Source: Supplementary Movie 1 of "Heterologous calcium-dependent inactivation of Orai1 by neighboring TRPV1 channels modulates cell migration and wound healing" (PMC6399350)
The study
The authors ask whether calcium entering through other plasma membrane channels, TRPV1 or the purinergic receptor P2X4, is sensed at the calcium channel Orai1 and affects its activity. Most of the work uses transfected HEK293 cells.

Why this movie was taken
It is the P2X4 half of a pair; the other movie uses TRPV1 and capsaicin. Live cells co-express Orai1-GCaMP3 (green; a calcium indicator fused to Orai1, brighter when calcium rises near it) and P2X4-CFP (magenta/purple; marks P2X4). CTP, an agonist that opens P2X4, is applied during the movie; a "CTP" label is seen in the last frame. Single panel, two colours overlaid. Images are TIRF (under 100 nm deep) with super-resolution (SRRF) reconstruction; the authors say each particle may represent a single channel. The bar at the bottom is marked 0 to 150 s and appears to show progress by changing from blue to red. Printed scale bar 60 nm.

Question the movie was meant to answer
What happens, if anything, to the fluorescence of Orai1-GCaMP3 particles when P2X4 is stimulated with CTP?

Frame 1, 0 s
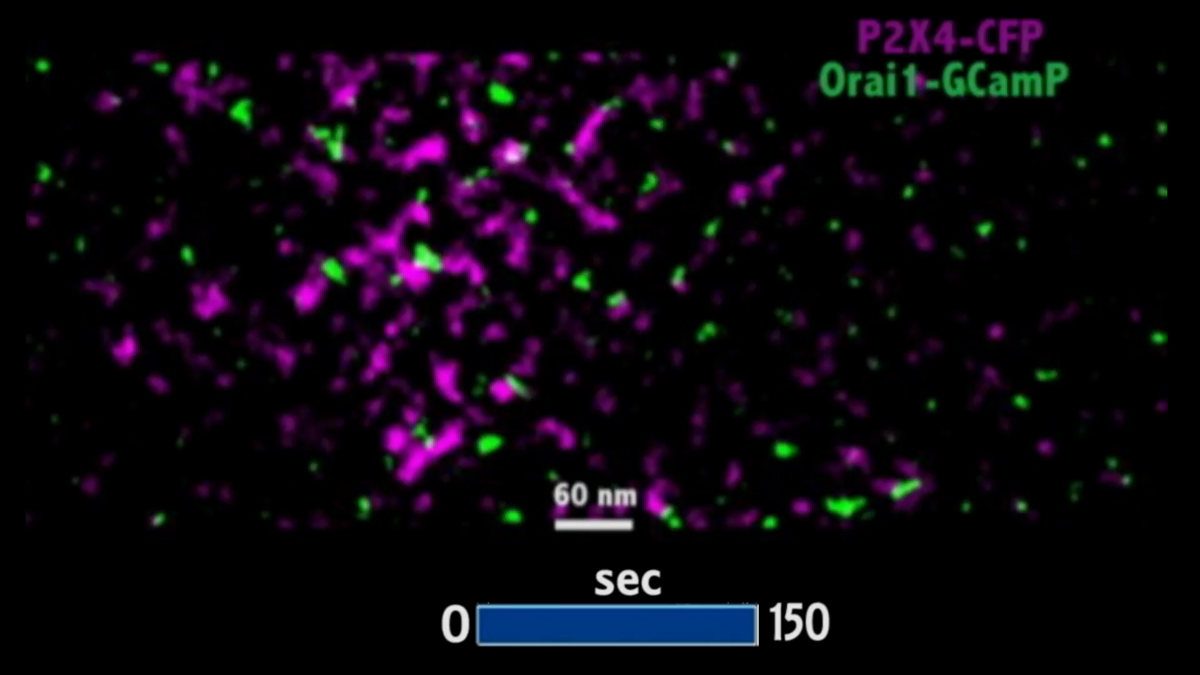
The plasma membrane here holds two separate calcium entry routes. P2X4 is a trimeric cation channel that nucleotides open directly within milliseconds, letting in sodium and calcium. Orai1 is a highly calcium-selective hexamer, normally opened by STIM1 when the ER store empties, and calcium accumulating near its inner mouth can feed back to inactivate it. GCaMP3 fused to Orai1 reports calcium in Orai1's immediate surroundings, whatever channel admitted it. The experiment will open P2X4 with CTP and ask whether its calcium reaches Orai1; a brighter particle would show that calcium rose there, but not by itself that Orai1's activity changed.

The membrane appears to be at rest, with the time bar unadvanced and no CTP label. Orai1-GCaMP3 forms sparse, separate puncta, a few bright and many dim. That is probably basal indicator fluorescence at resting calcium, with the differences reflecting channel number, local calcium or depth in the TIRF field. P2X4-CFP forms patches and short chains, densest in one region of the membrane. Some Orai1 puncta abut or partly overlap P2X4, while others lie well apart, so the two are mostly distinct populations at mixed distances. Overlap at this resolution does not prove binding. These intensities are the baseline for the CTP response.

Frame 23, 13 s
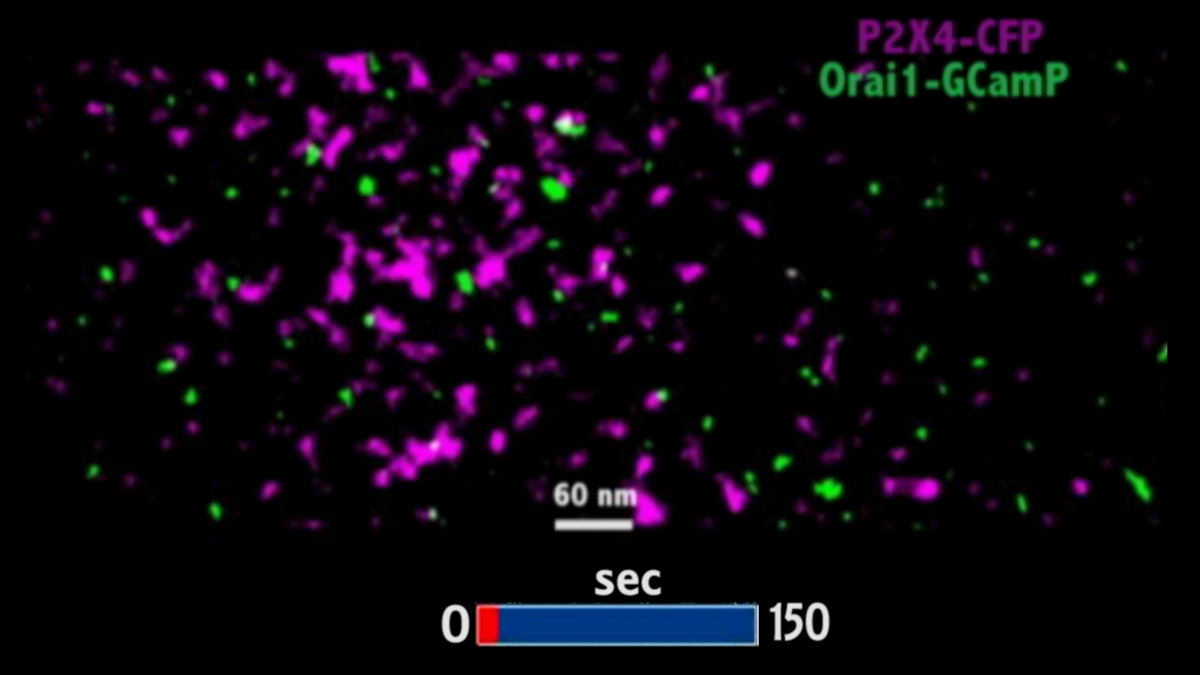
The membrane still looks unstimulated: no CTP label is present, and Orai1-GCaMP3 shows no brightening. About 60 Orai1 puncta are resolvable at a time, as at the start, but their summed signal has begun to fall, probably from bleaching or dark-state switching of the indicator, though a small fall in resting calcium would look alike. Individual puncta do not hold their place or brightness. Bright Orai1 particles vanish and others appear elsewhere within a few seconds, including a few newly overlapping P2X4, but these contacts are as short-lived as the rest.

Lateral diffusion could explain this, since resting Orai1 in HeLa and HEK293 cells diffuses at about 0.1 µm² per second (PMC6658532), enough to cross a field this small in seconds. Movement in and out of the thin TIRF layer, brief calcium fluctuations, or SRRF's sensitivity to flicker could also contribute. P2X4-CFP reshuffles too, yet its densest region and a smaller patch below it persist, suggesting that the receptors are loosely confined there or that the membrane lies closer to the glass.

The earlier baseline should therefore be read across the Orai1 population, not particle by particle.

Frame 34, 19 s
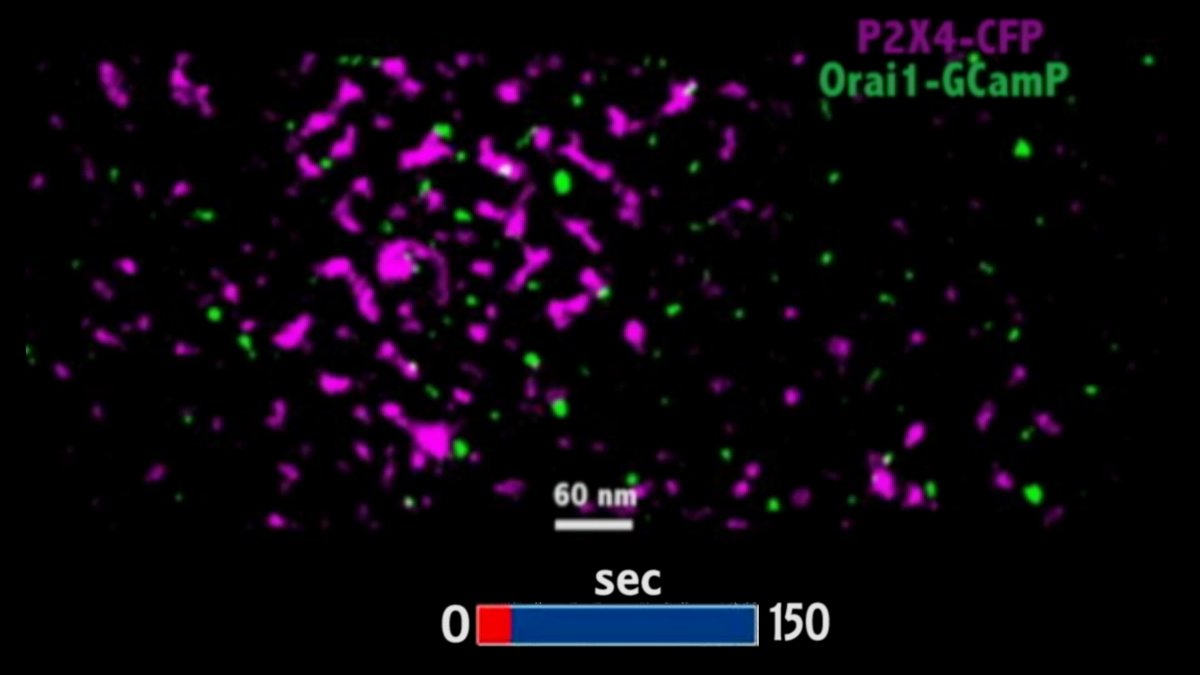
The membrane still appears unstimulated: there is no CTP label, and the Orai1-GCaMP3 particles as a population stay sparse and mostly dim, so calcium near Orai1 has not risen detectably. If anything, their summed signal is still falling. One strong Orai1 signal overlaps P2X4 in its densest region at about 18 s but is gone in the next update. Similar brief overlaps were present earlier, so this is baseline fluctuation, not evidence that P2X4 has opened.

P2X4 keeps its regional bias, including the lower patch, while the patches and chains within it are redrawn. That fits receptors exchanging within a favoured area of membrane, or an area lying closer to the glass.

Both channels' patterns hold still for about two seconds and then change almost everywhere at once, so each picture is one separate reconstruction. The short contacts noted earlier therefore cannot be read as binding lifetimes, and diffusion within each step remains possible but cannot be followed.

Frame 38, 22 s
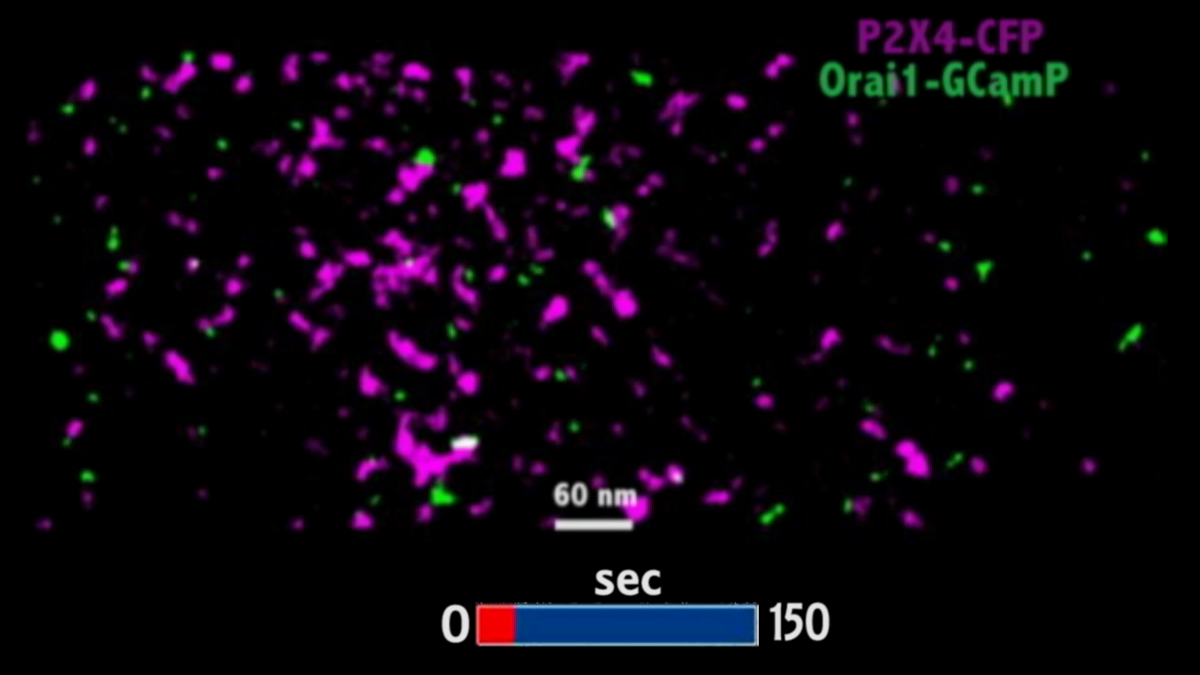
Calcium around Orai1 still appears to be near its resting level. No CTP label has appeared, and across the membrane the Orai1-GCaMP3 particles remain sparse and mostly dim, with no general brightening. Both channels' patterns hold through 20 s and are redrawn by 22 s, in keeping with the stepwise updates noted earlier.

The persistent lower P2X4 patch is now branched, with one intense Orai1 signal overlapping its edge and another abutting it. Orai1 also sat beside this patch at 19 s, so some Orai1 may repeatedly occupy the same membrane neighbourhood, although chance encounters in a crowded area could do the same. The overlap is unlikely to be simple CFP spillover, because most equally strong P2X4 patches carry no Orai1 signal. It could reflect a local calcium fluctuation, several channels together or reconstruction flicker. As a single unstimulated spot, it does not show that P2X4 is supplying calcium to Orai1.

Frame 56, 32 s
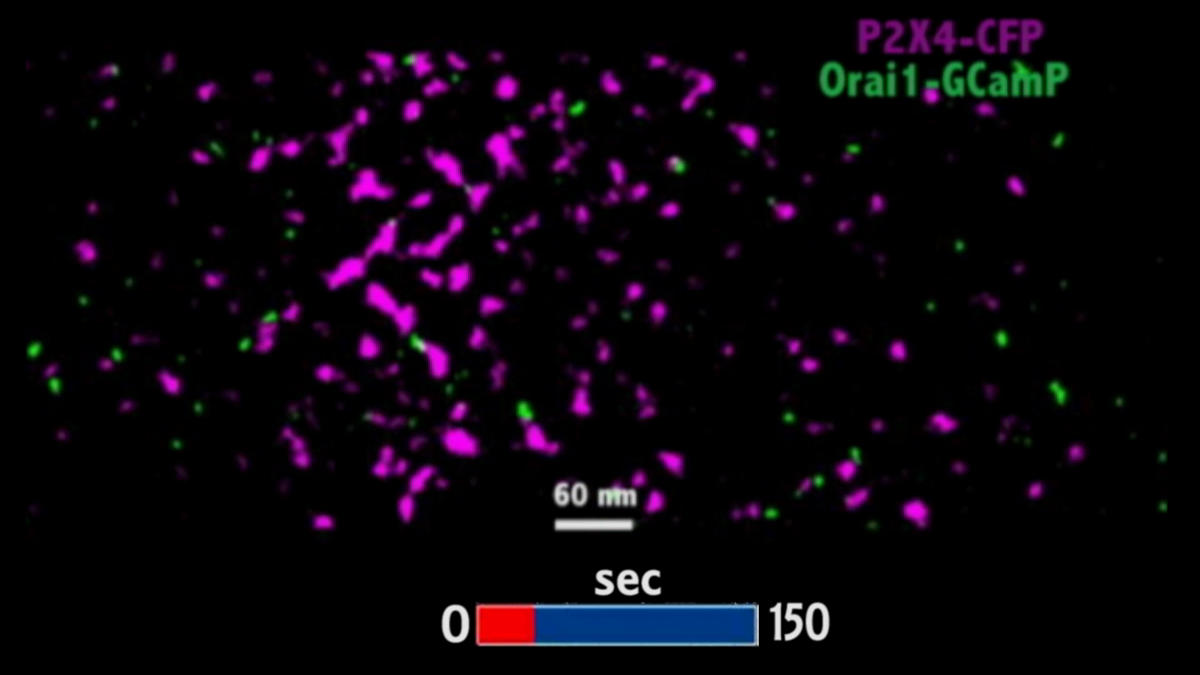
Orai1-GCaMP3 has dimmed as a population before any agonist: the puncta fall from about 60 at the start to about 30 by 32 s, and their summed signal to less than half, with no CTP label. P2X4-CFP loses much less over the same time, so a shift in focus alone is unlikely. Bleaching or dark-state switching of GCaMP3 is probable, but falling calcium or loss of Orai1 from the TIRF layer could contribute. In resting cells generally, P2X4 without nucleotide and Orai1 without STIM1 stay almost entirely closed, while pumps hold cytosolic calcium near 100 nM, below GCaMP3's most responsive range.

A very strong Orai1 signal abuts P2X4 in its densest region at 24-25 s, then is gone by 27 s. Others appear beside the lower P2X4 group at 31 s. Such returns weakly favour shared membrane neighbourhoods, but crowded P2X4 would also produce them by chance. ATP leaking from cells could briefly open P2X4, though an equally bright Orai1 spot low in the P2X4-poor membrane at 24-25 s argues against needing that.

The lower P2X4 patch breaks into separate pieces by 29 s and 32 s, so what persists is a favoured area rather than a stable cluster.

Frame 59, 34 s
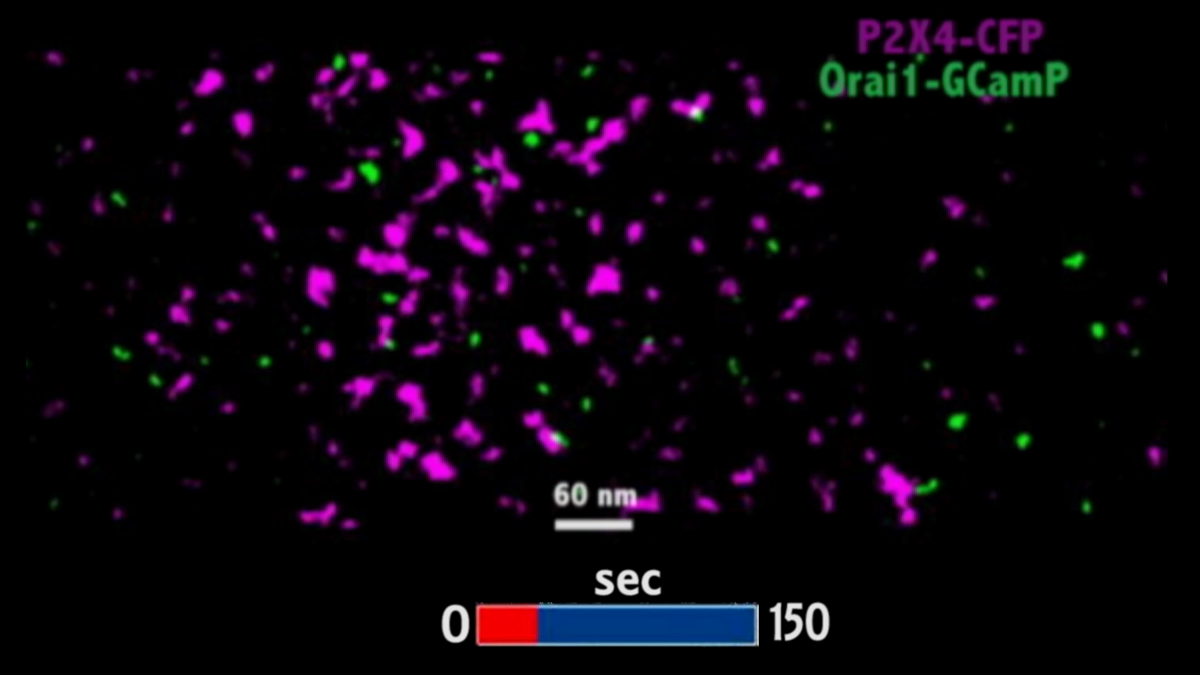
Orai1's surroundings probably remain near resting calcium, with P2X4 still waiting for its agonist: no CTP label is present. Both patterns hold through 33 s and are replaced by 34 s, when Orai1-GCaMP3 particles are no more numerous but a few are brighter. The gain is modest, rests on one update and leaves the population at about half its starting number, so it is best read as scatter on a dimmed baseline.

Where these particles sit is informative. Some lie among the dense P2X4, but several of the brightest sit in the P2X4-poor part of the membrane, while most large P2X4 patches have no bright Orai1 beside them. Calcium entering through an open channel is steepest within tens of nanometres of its pore, so early P2X4 opening would be expected to favour close neighbours. The scatter argues against that, though calcium spreading through the cytosol could reach distant Orai1 too.

Orai1 again overlaps P2X4 in the lower group, and P2X4 now gathers into a larger cluster in its sparse region, with Orai1 at its edge. Chance encounters could still explain both.

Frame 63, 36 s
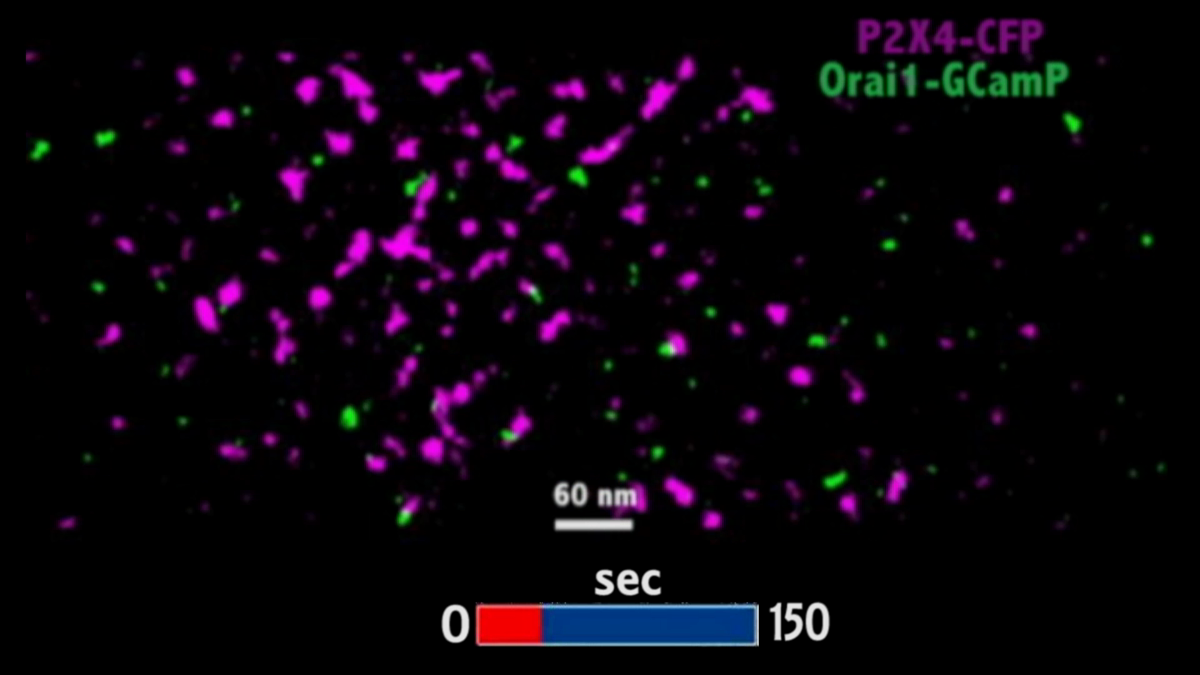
Orai1's surroundings still show no clear calcium signal, and no CTP label is present. Bright Orai1-GCaMP3 particles are more numerous at 36 s than at 32-34 s, about 37 puncta against just under 30, but this is still far below the 60 or so of the first seconds. It is therefore a partial rebound from a low point, within the scatter between updates, rather than a rise above the resting baseline.

Bright Orai1 again spans the membrane: some particles overlap or touch P2X4, including one in the lower group, but others lie isolated in the P2X4-poor area. Most P2X4 patches still have no bright Orai1 beside them. The agonist-free membrane therefore already contains a background of close pairs, and any CTP effect must exceed it.

The larger P2X4 cluster seen at 34 s in the sparse region is replaced by smaller separate patches, with Orai1 nearby but no longer at its edge. This argues against a stable assembly there, while P2X4's broader regional bias persists.

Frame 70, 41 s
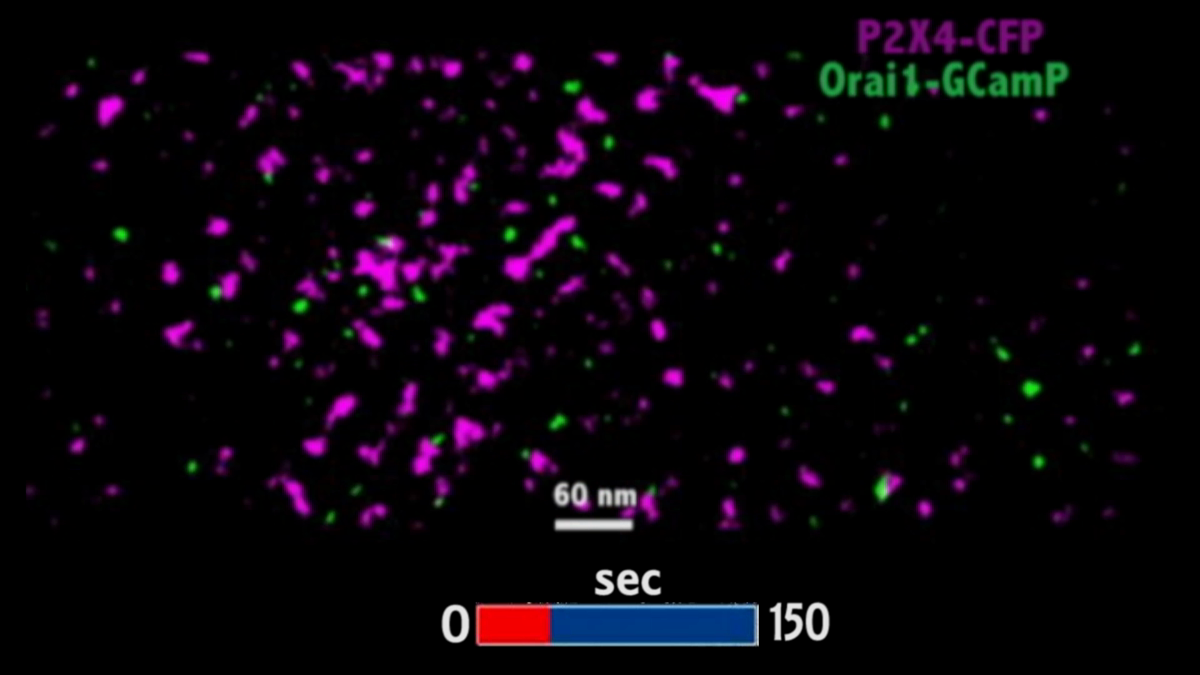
Calcium around Orai1 still appears to be near rest, and no CTP label is present. The partial rebound at 36 s does not build. After the redraws at 39 s and 41 s, most Orai1-GCaMP3 particles are small or dim, with only a few strong ones, so the population has settled at a little over half its starting number.

At 39 s several Orai1 signals coincide with P2X4 in its dense region, but by 41 s most of these overlaps are gone. P2X4 has meanwhile gathered into a large, irregular cluster there, at a spot it has occupied since the start, with one Orai1 overlapping its edge and several weaker ones around it. If P2X4 were leaking calcium, these close neighbours should be among the brightest Orai1 particles. Instead, one of the strongest lies isolated in the P2X4-poor membrane. Crowding probably explains the closeness, which would place some Orai1 within reach of P2X4's calcium once CTP opens it.

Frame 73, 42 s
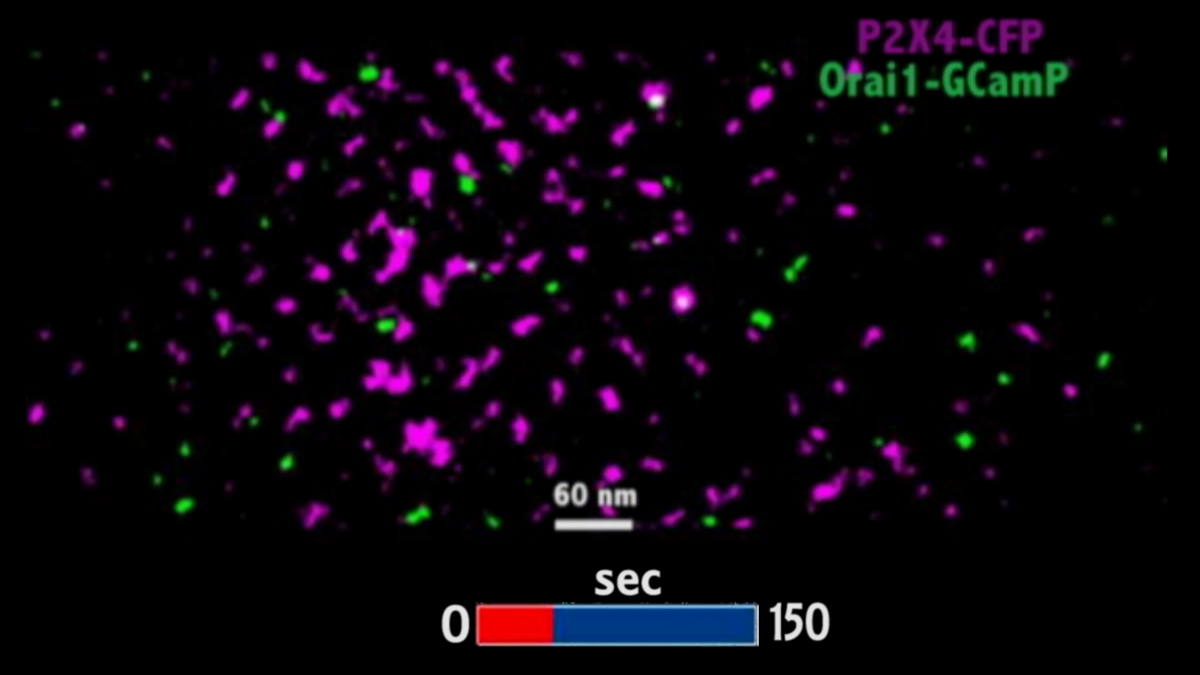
Orai1 still sits near resting calcium as a population, but this redraw brings a few Orai1 channels into closer apparent register with P2X4. No CTP label is present. By 42 s two compact P2X4 patches at the edge of the dense region carry strong Orai1-GCaMP3 signal within them, and a few weaker overlaps lie nearby. Local calcium leaking from P2X4 could produce this, but similarly bright Orai1 particles stand alone in the P2X4-poor membrane, and the largest P2X4 clusters have little or no bright Orai1. One update cannot separate a calcium rise from chance.

Overlap may also overstate closeness: the TIRF layer is flattened into one plane, and in other cells P2X4 is constantly internalised through the adaptor AP2 (PMC9296432), so some P2X4 could be in vesicles just beneath surface Orai1.

The irregular P2X4 cluster of 41 s is redrawn as separate clumps, but P2X4 still covers the same spot in the middle of its dense region, as it has in every update so far. That points to a lasting site whose shape or occupants change, rather than to one rigid assembly.

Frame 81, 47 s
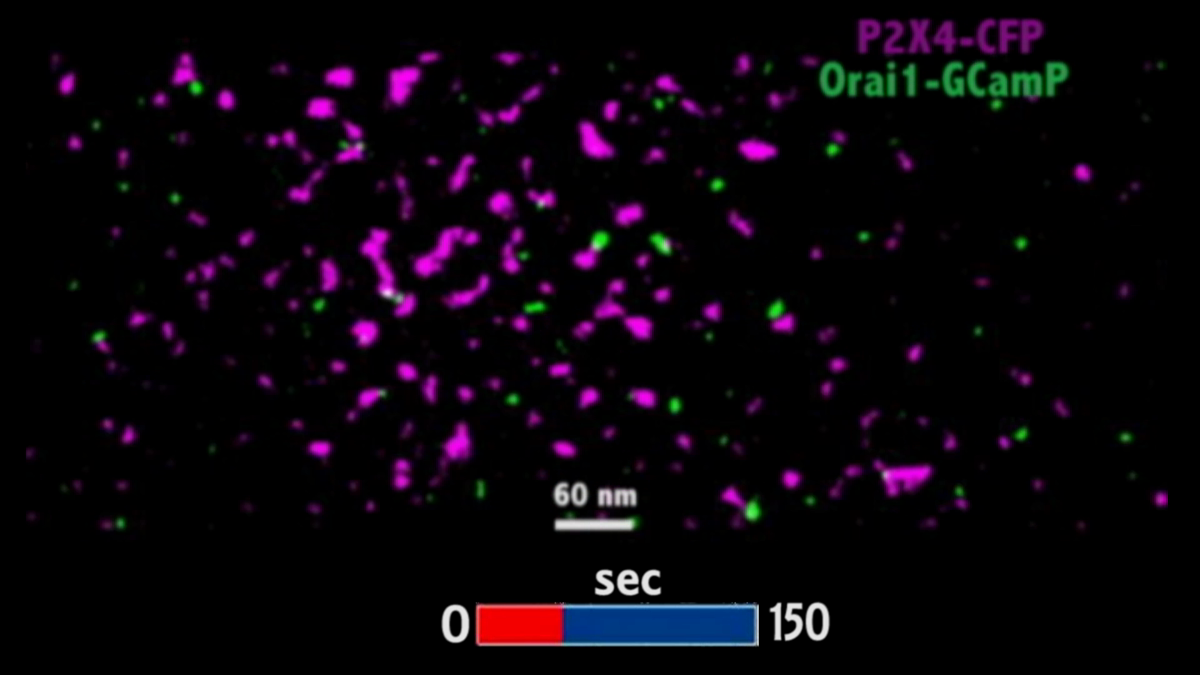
Orai1's surroundings still appear to be near resting calcium, with no CTP label and no general brightening of Orai1-GCaMP3. The two strong Orai1-P2X4 overlaps seen at 42 s last through 43 s and are gone by 45 s, so they were probably passing coincidences or flicker rather than lasting sites of P2X4 calcium leak.

By 47 s, though, more of the strongest Orai1 particles touch P2X4, including a pair at the edge of the dense region and one beside a patch just outside it, while those alone in the P2X4-poor membrane are mostly small. That is the pattern local P2X4 calcium would produce, but it rests on one update, and most P2X4 patches, including large ones, still lack bright Orai1. Chance in a crowded membrane remains sufficient.

P2X4 lines up in chains at 45-46 s and is again in shorter pieces by 47 s. Low in the P2X4-poor membrane a large patch reappears where one stood at 34 s, fitting a favoured spot with changing occupants.

